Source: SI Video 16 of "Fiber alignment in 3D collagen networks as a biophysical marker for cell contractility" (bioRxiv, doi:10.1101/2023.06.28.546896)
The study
The authors embed contractile cells in 3D fibrous gels, measure the orientation and density of the fibers around them, and test how these measures relate to the traction forces of the cells.

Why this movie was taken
It follows one primary human hepatic stellate cell and the collagen around it over time. No drug treatment is mentioned. The cell sits in a 1.0 mg/ml collagen type I gel. Single panel, 3D rendering in a white outline box. Green: the cell (calcein stain), segmented by Yen thresholding. Brown: collagen fibers (second harmonic generation), Sato-filtered to highlight fiber structure. Transparency of both depends on signal intensity. Stacks are about 30 min apart, starting after 7 h of culture in collagen; the printed clock (h:min:s) runs from 7:00:00 to 20:03:40. No scale bar; a stack of the same cell in another video is 255 × 255 × 50 µm, and the box here is probably the same field.

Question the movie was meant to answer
How do the cell and the surrounding collagen fibers behave over these hours, and does the arrangement or density of the fibers change, and if so where?

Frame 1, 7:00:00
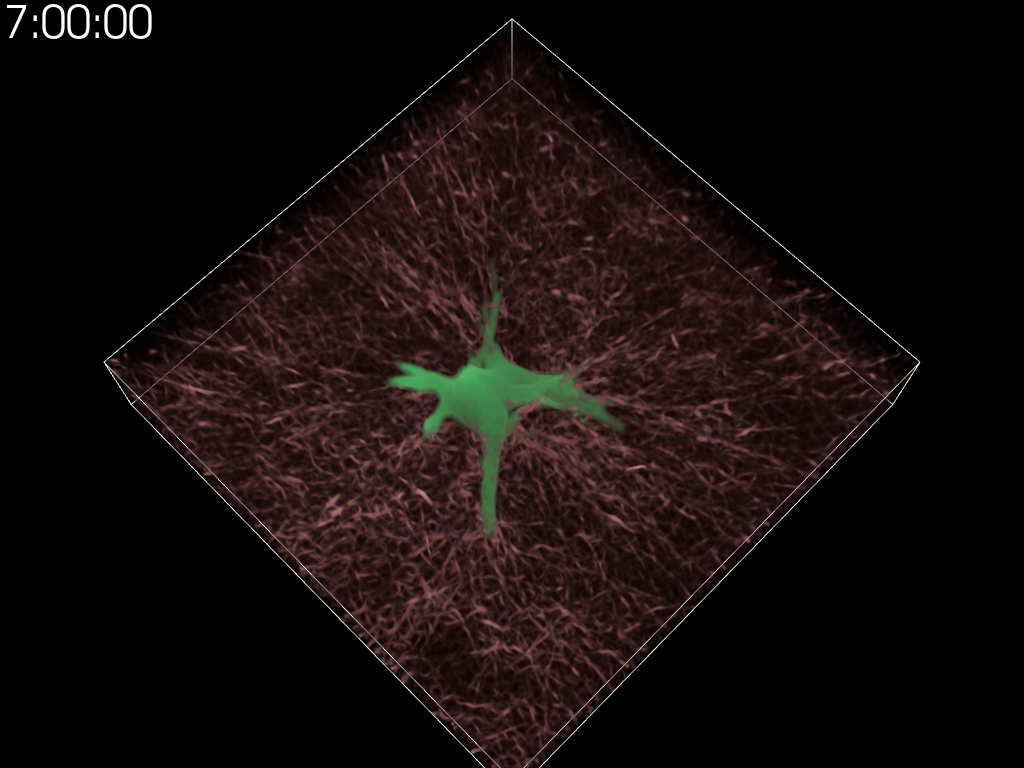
This hepatic stellate cell has already spread into the collagen and is probably pulling on it: after 7 h its body sends out several arms, some of them forked, and fibers fan out from the tips of the longer ones, most clearly beyond the broad branched arm. In the liver, stellate cells store vitamin A, and after injury they become contractile, matrix-producing myofibroblasts that drive fibrosis. From other work, such cells grip collagen through integrins and pull with actomyosin. Because collagen fibers buckle under compression and stiffen when stretched (PMC12973349), pulling draws them inward and turns them toward the cell, carrying force over long distances. Calcein, retained by living cells, reports cell shape but not force; second harmonic signal reports fibrillar collagen.

The movie tests whether fibers become more radial or denser over the next 13 h, and whether this stays close to the cell. Here the network is already uneven: many fibers near the arms point toward the cell, and they crowd the flanks of the broad arm more densely than the outer gel, most of which is a tangled mesh without one common direction. Seven hours of pulling could explain this, but with no image from before spreading, some alignment may date from gel polymerization, and the cell may have extended along existing fibers. Filtering makes brightness an imperfect measure of density.

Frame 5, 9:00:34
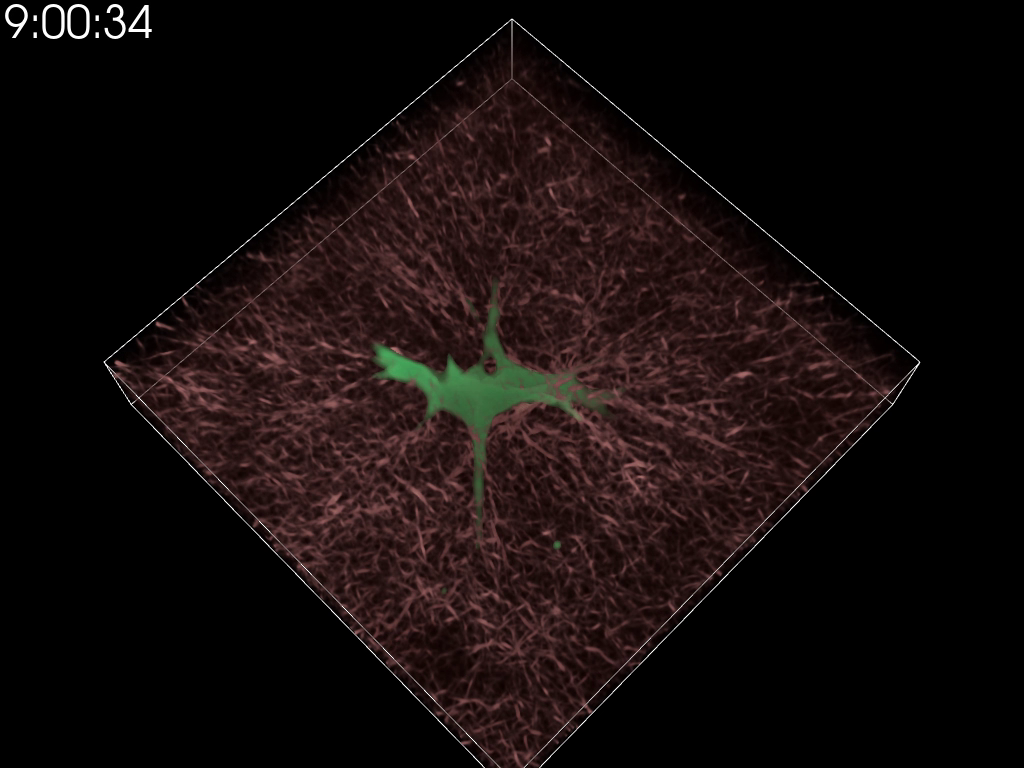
The cell is redistributing its arms while keeping its main anchors, and it is already drawing collagen in from one side. Between 7:00 and 9:00, fibers 65–105 µm from the cell center beyond the broad arm shift about 5 µm toward the cell, while those beyond the forked arm move by less than 1 µm. That inward drift is what traction would produce, and it reaches well beyond the arm tip, although the outer mesh does not visibly change its texture.

The stubby arm beside the forked one thins to a spike by 8:30 and barely shows by 9:00. It is probably reduced to a thread rather than absorbed, since a flat projection of the same cell from this study still shows one. The forked arm swings and reaches about 5 µm outward. The long arm opposite the upper one narrows, but its tip holds its place among converging fibers, suggesting that its adhesions there persist. The rounded body becomes slimmer, with concave edges between arms, the shape expected when cortical tension is balanced by a few fixed anchors. Some of the thinning could be calcein loss falling below the threshold.

Fibers stay gathered around the broad arm and in the angle between it and the long arm, though a dimmer, more transparent cell also exposes more of them.

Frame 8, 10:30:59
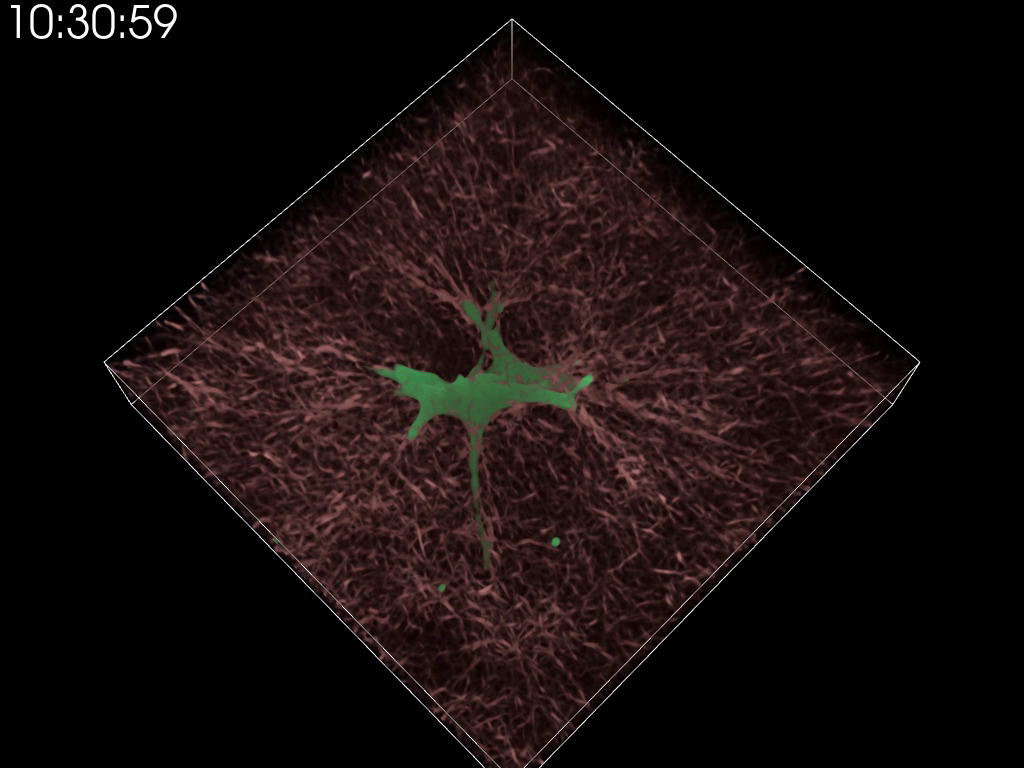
The stellate cell is now adding anchors along tracks of aligned collagen while it shortens others, and it begins to pull from its second end. Collagen beyond the forked arm, nearly still until 9:00, has come in by 3 to 4 µm by 10:30, and that beyond the broad arm by about 7 µm since the start.

The upper arm sprouts a side branch that grows from a faint spike into a clear fork by 10:00 and then thickens, while the original branch thins. The new branch points into a fiber bundle that becomes more distinct at its tip. Probably the bundle guides protrusion, and pulling through the new adhesions tightens it. A short process lengthens and thickens below the forked arm, where the stubby arm had thinned, so the cell reuses that site. The long arm lengthens and thins further.

Meanwhile the forked arm draws back to a blunter end with a thin leading spike, and the broad arm's diffuse end condenses into a compact prong, as expected if weaker adhesions let go.

Fibers stay crowded around the broad arm although that arm, unlike the body, is rendered more solidly again, so my earlier worry that dimming merely exposed them weakens. The angle between the upper and forked arms has grown poorer in fibers since the start, perhaps because they were drawn to the tips. The outer mesh keeps its disordered texture even where it shifts inward.

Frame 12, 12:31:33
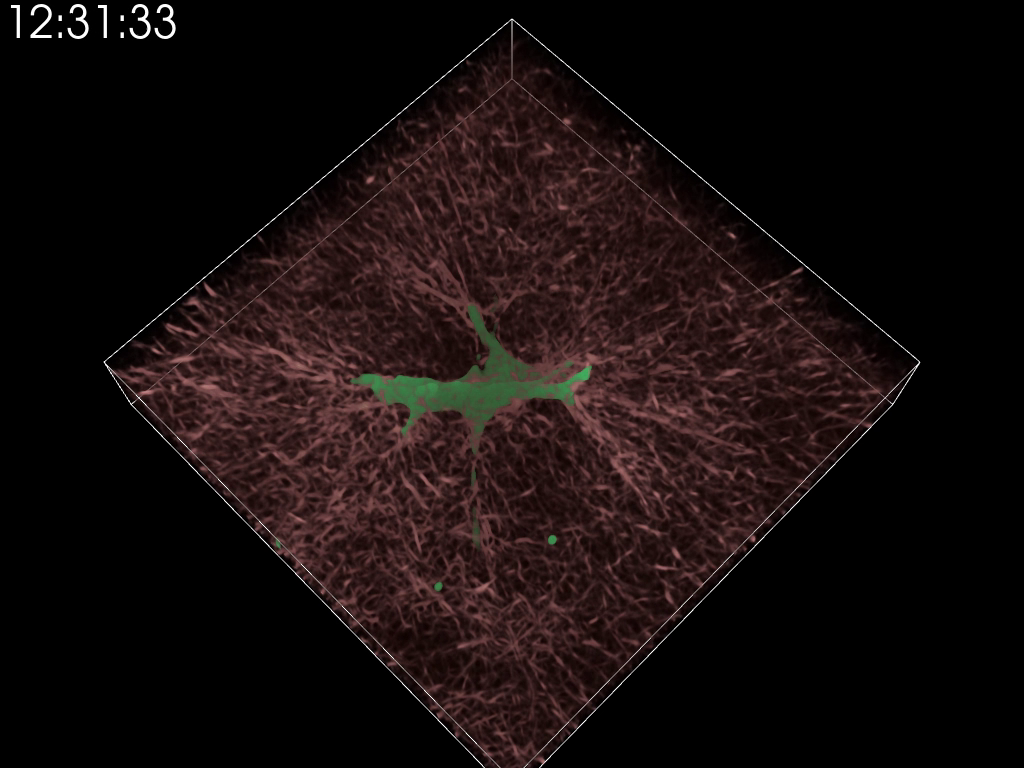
The stellate cell is settling onto one main axis and reeling in collagen from both ends of it. Since 7:00, fibers 65–105 µm out have moved toward the cell by about 9 µm beyond the broad arm and 7 to 8 µm beyond the forked arm, with the forked side now moving fastest. Inward movement across that axis is less than half as large. This is the best sign so far of sustained pulling, although force itself is not shown.

In the upper arm, the thinning original branch becomes a detached-looking fragment by 11:30 and is nearly gone by 12:00, while the newer branch persists on its bundle. This fits the idea that aligned, stiffened collagen stabilizes adhesions. The original branch may survive as a thread, because a flat projection of the same cell keeps faint calcein along it, and a few fibers still converge on its end.

The forked arm reverses its earlier retraction: its leading spike extends outward and fills in even as the collagen ahead of it comes inward. The short process beside it thins late. The long arm thins and its tip pulls back slightly; its gaps probably mark a thread below the calcein threshold rather than true breaks.

Beyond the broad arm, part of a looped tangle is drawn out into straighter strands leading to the tip, while a small loop remains in the bundle. Most of the outer mesh stays disordered.

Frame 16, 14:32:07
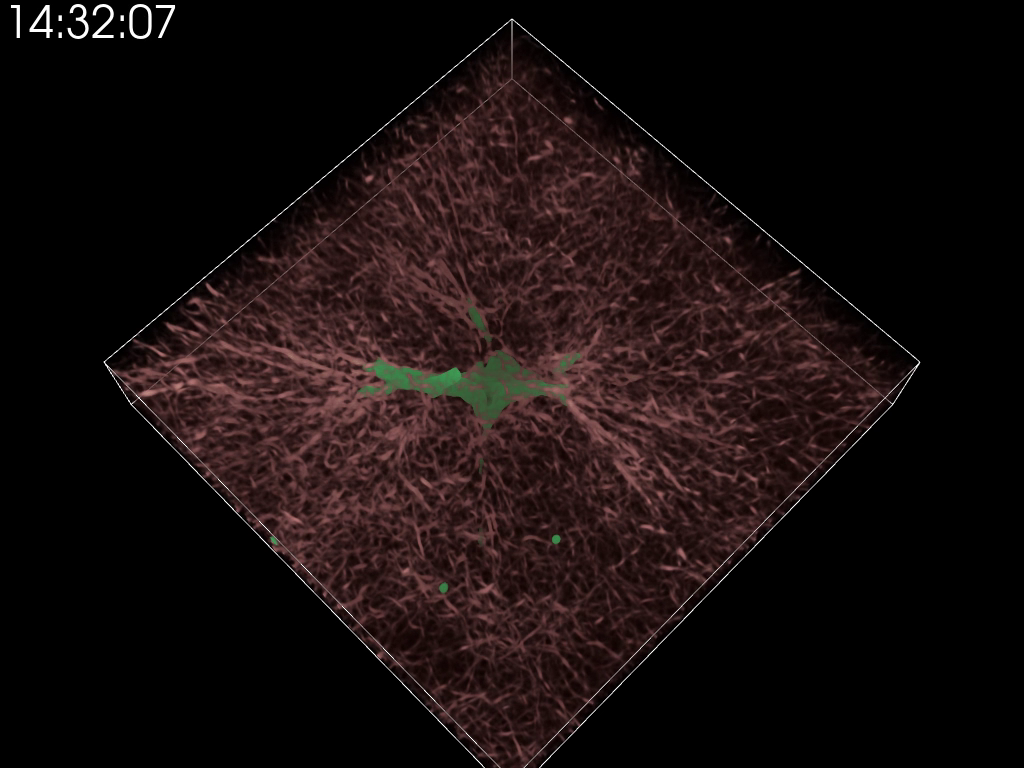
The stellate cell has finished most of its pulling-in and now holds the gel under what is probably steady tension along its main axis. Collagen beyond the broad and forked arms comes in slightly more until about 13:00, to a combined 16 to 18 µm since 7:00, and then stops. Beyond the forked arm, straighter and more crowded strands now run toward the edge of the imaged volume, where fibers were shorter and more mixed, while the bundle beyond the broad arm stays taut. The outer mesh elsewhere remains disordered, so alignment has spread along this axis rather than everywhere.

The cell's apparent collapse at 13:00 comes from calcein segmentation, not from the cell: the small separate calcein spots vanish too, the shape returns within 30 min, the fibers do not recoil, and a flat projection shows the cell intact at that time. The hole in its body at 14:00 is likewise a region of weak calcein. The upper and long arms' present gaps are therefore doubtful retractions.

The short process beside the forked arm is lost and stays lost when the rest reappears at 13:30, so it probably retracted. A rounded bulge appears at the forked arm's base and persists for an hour, longer than a typical bleb; it may be cytoplasm gathering there. The broad arm's compact prong fades into fragments, yet a dense patch of fibers, plainly exposed at 13:00, stays at its end.

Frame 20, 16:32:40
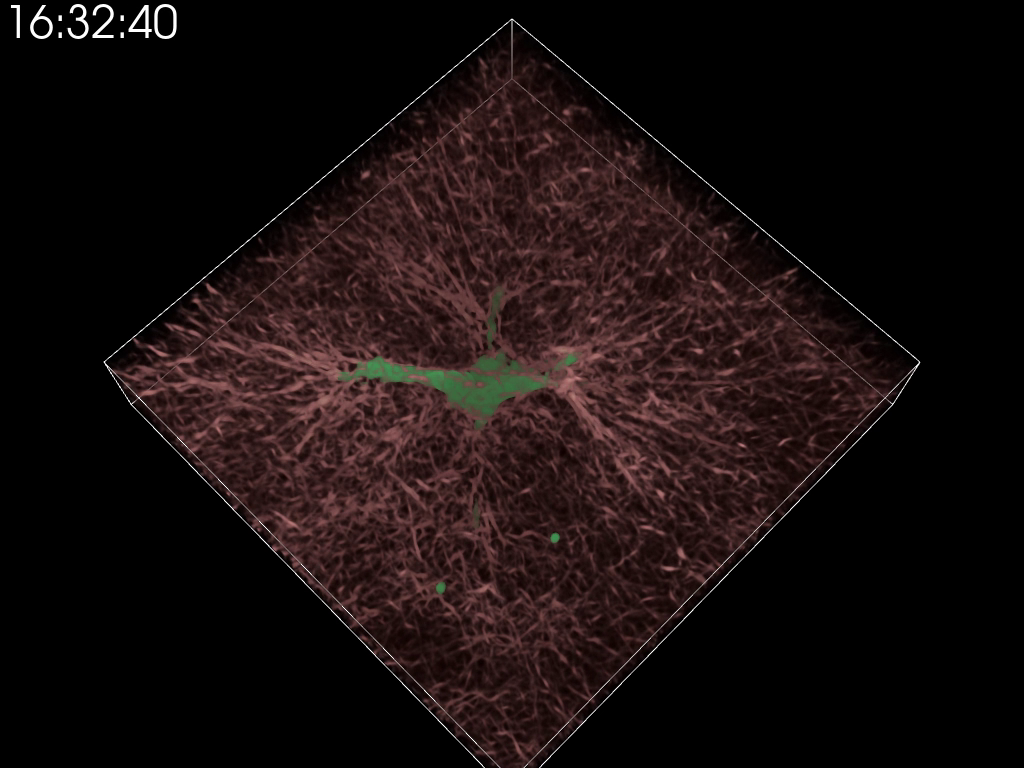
The stellate cell lets go of one anchor, and the gel there eases back. The upper arm reconnects to the body at 15:02 through a thread, then loses its branch on the strong bundle by 15:30. Another appears beside it and is longer by 16:30. It lies along the track of the original branch that faded around 12:00, so the cell has strengthened an old site rather than found a new one; that branch had probably survived as a faint thread.

Between 14:32 and 16:00 the collagen beyond the upper arm moves back outward by about 2 µm, nearly all it had gained there, while the gel beyond the long, broad and forked arms hardly moves. The abandoned branch was therefore probably bearing load. Yet the bundle it left stays gathered, which suggests lasting remodeling close to the grip; a flat projection shows no calcein on it. This weakens my suggestion that aligned bundles stabilize adhesions.

The forked arm trades two prongs for a single tapered tip that reaches farther out, and the bulge at its base flattens, perhaps as its cytoplasm spreads along the arm. Fibers converge more tightly on this tip, and the dense patch at the broad arm's end grows denser. Along this axis the collagen no longer moves inward.

Calcein reappears at the long arm's far end, so that arm has probably thinned rather than fully retracted. The outer mesh remains largely disordered.

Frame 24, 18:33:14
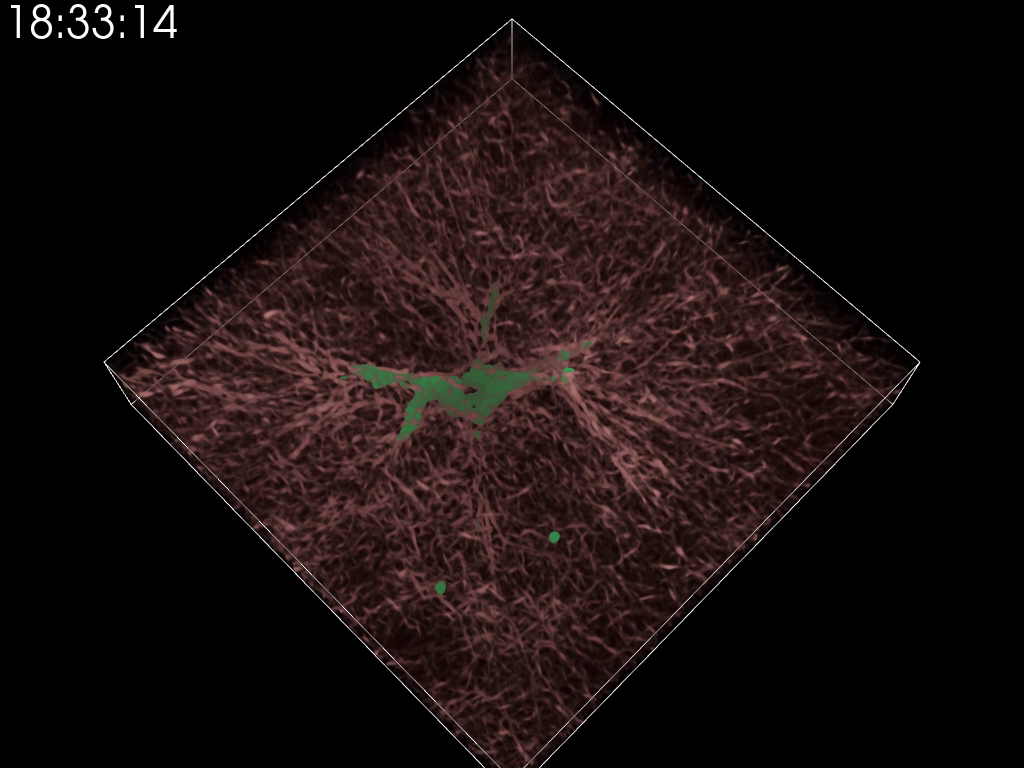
The stellate cell is reopening an old anchor site at the base of the forked arm, on the side facing the long arm. A thin, gapped process appears there by 18:03, and its tip ends almost exactly where the short process ended before it was lost around 13:00. By 18:33 it is thick and continuous but no longer, so the cell reached quickly and then probably moved cytoplasm in behind. It lies among fibers that already sloped toward the body, which suggests guidance by collagen that earlier pulling had aligned. A thread below threshold could have marked the path, although none shows in this movie in the hours between.

The forked arm keeps its reach but narrows beside the new process, perhaps because cytoplasm is shifting into it. A cleft also deepens between this arm's base and the body, close to where the calcein failed at 14:00, so it may be a dim region rather than a real break. The long arm's far fragment fades, yet fibers along its track stay gathered.

The main bundles hold their pattern, the collagen along the main axis moves little further inward, and the outer mesh stays disordered. The new arm has not densified its fibers, so visible remodeling seems to lag behind protrusion.

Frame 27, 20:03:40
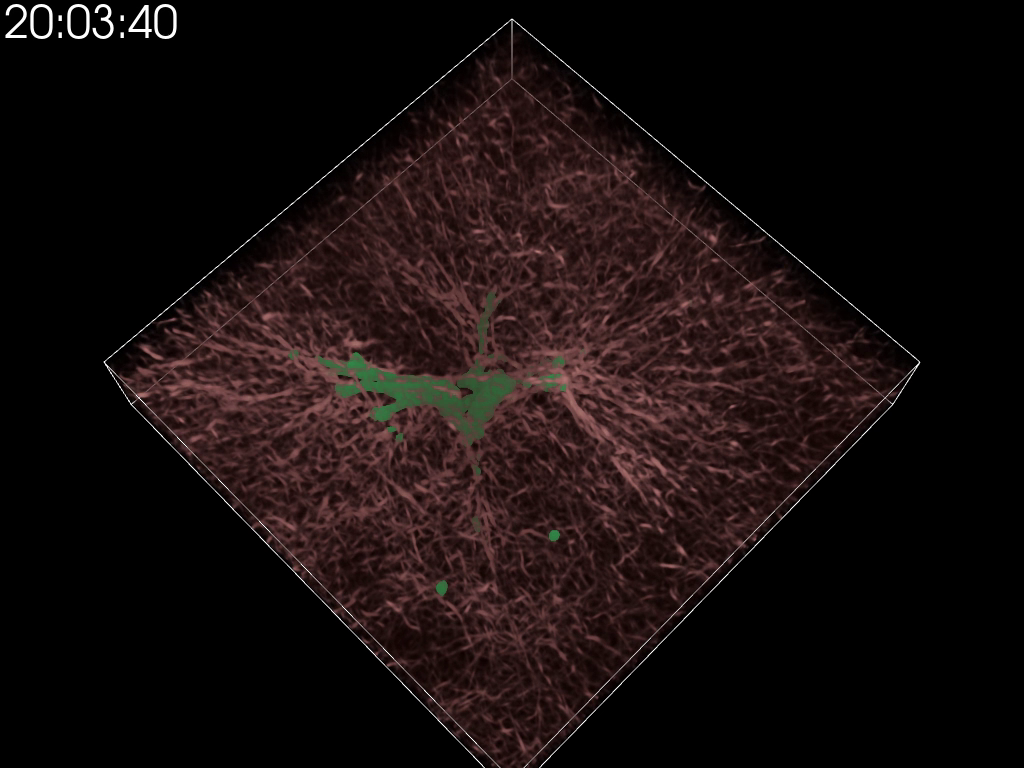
The stellate cell shifts its effort back to the forked arm and largely gives up the newest process, so that anchor was short-lived. The new process first swells into a blunt club by 19:03. By 20:03 it has shrunk to a short prong turned toward the forked arm, with small calcein remnants at its old tip, as if its adhesions failed and the tail peeled away. Meanwhile the forked arm's narrowed stretch fills by 19:33, its tip reaches farther out, and its end then splits into several prongs among crowded fibers, probably fed by cytoplasm from the failing process. The cleft between this arm's base and the body does not close; it remains as a small gap, probably a patch of weak calcein.

The broad arm briefly regains a compact prong, then fragments again, while its dense fiber hub and radiating strands persist. Calcein spots along the long arm's track support a thin surviving thread.

Over 13 h, collagen moved inward along the main axis, by 12 to 13 µm beyond the broad arm and about 7 µm beyond the forked arm, nearly all of it before 13:30. It gathered at the arm tips and straightened along this axis, leaving a fiber-poor gap between the forked and upper arms. Most of the outer mesh stayed disordered. The inward movement supports sustained traction but does not measure its force.

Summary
A hepatic stellate cell, the liver cell that drives fibrosis once activated, holds itself in collagen by a few arms and probably pulls through integrins and actomyosin, known from other work. At 7:00 it is star-shaped, with fibers already fanning from its arms and crowded beside the broad one. Collagen beyond the broad arm moves inward from the start, and collagen beyond the forked arm from about 9:30. By 10:30 the cell adds an upper branch on a fiber bundle. By about 13:00 it has settled onto one axis between the forked and broad arms, and the inward movement levels off at a combined 16 to 18 µm. By 15:30 the upper arm has left the strong bundle for its older track, and the gel there eases back by about 2 µm. A process beside the forked arm returns to an old site, thickens by 18:33 and has largely withdrawn by 20:03, when the forked arm reaches farther and splits. So anchors turn over within hours and reuse sites, while the main collagen pattern builds up and persists. Fading calcein makes some apparent retractions doubtful, especially in the long and broad arms; the collapse at 13:00 is a segmentation failure.

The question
Largely answered. The cell stays branched but becomes more elongated, and the fibers change. Fibers 65–105 µm from the cell center move toward it mainly along the long axis, with less than half as much across it. Beyond the forked arm they become straighter, more radial and denser out to the edge of the volume by 14:32. Beyond the broad arm they were already radial at 7:00; there the change is mainly inward movement, tighter strands and a hub that grows denser at the arm's end. Most of the outer mesh elsewhere remains disordered. Comparing 7:00 with 14:32, 16:32 and 20:03 shows this best. The movie shows no force, has no image from before spreading, and includes no relaxed or cell-free control. Filtering and intensity-dependent transparency make density an approximate measure. The inward movement, and its partial return when an arm lets go, make traction the likely cause.

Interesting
First, when the upper arm leaves its bundle between 14:32 and 16:00, the gel farther out recoils, but the bundle itself stays gathered to 20:03. Distant deformation may be mostly elastic and the bundle near the grip plastic; I am moderately sure, from one event. Elsewhere, collagen bundles between cell pairs partly outlast cytochalasin D, even when formed with matrix metalloproteinases inhibited (PMC5635002), and this study reports that fiber orientation and intensity relax by only about 30% after that drug at 2 days. Relaxing a cell like this at several times would show when the bundles become permanent.

Second, a gap between the forked and upper arms grows poorer in fibers until about 11:00, partly refills from 13:30 to 16:30, and is clear again at 20:03. Fibers may have been pulled to the tips or digested, or they may be turned along the optical axis, where second harmonic signal is weak. The refilling argues against digestion alone. I am fairly sure of the gap, not of its cause. Fluorescent collagen with and without a protease inhibitor would separate these.

Third, the cell returns to two former sites: the upper arm to its original track by 15:30, and a process beside the forked arm at 18:03 to almost the same end point as the one lost around 13:00. Aligned collagen may act as a memory that guides later protrusion. The upper branch may simply have survived as a thread, so only the second is a clear regrowth, and this is tentative. Cutting those fibers by laser, or counting regrowth in many cells, would test it.

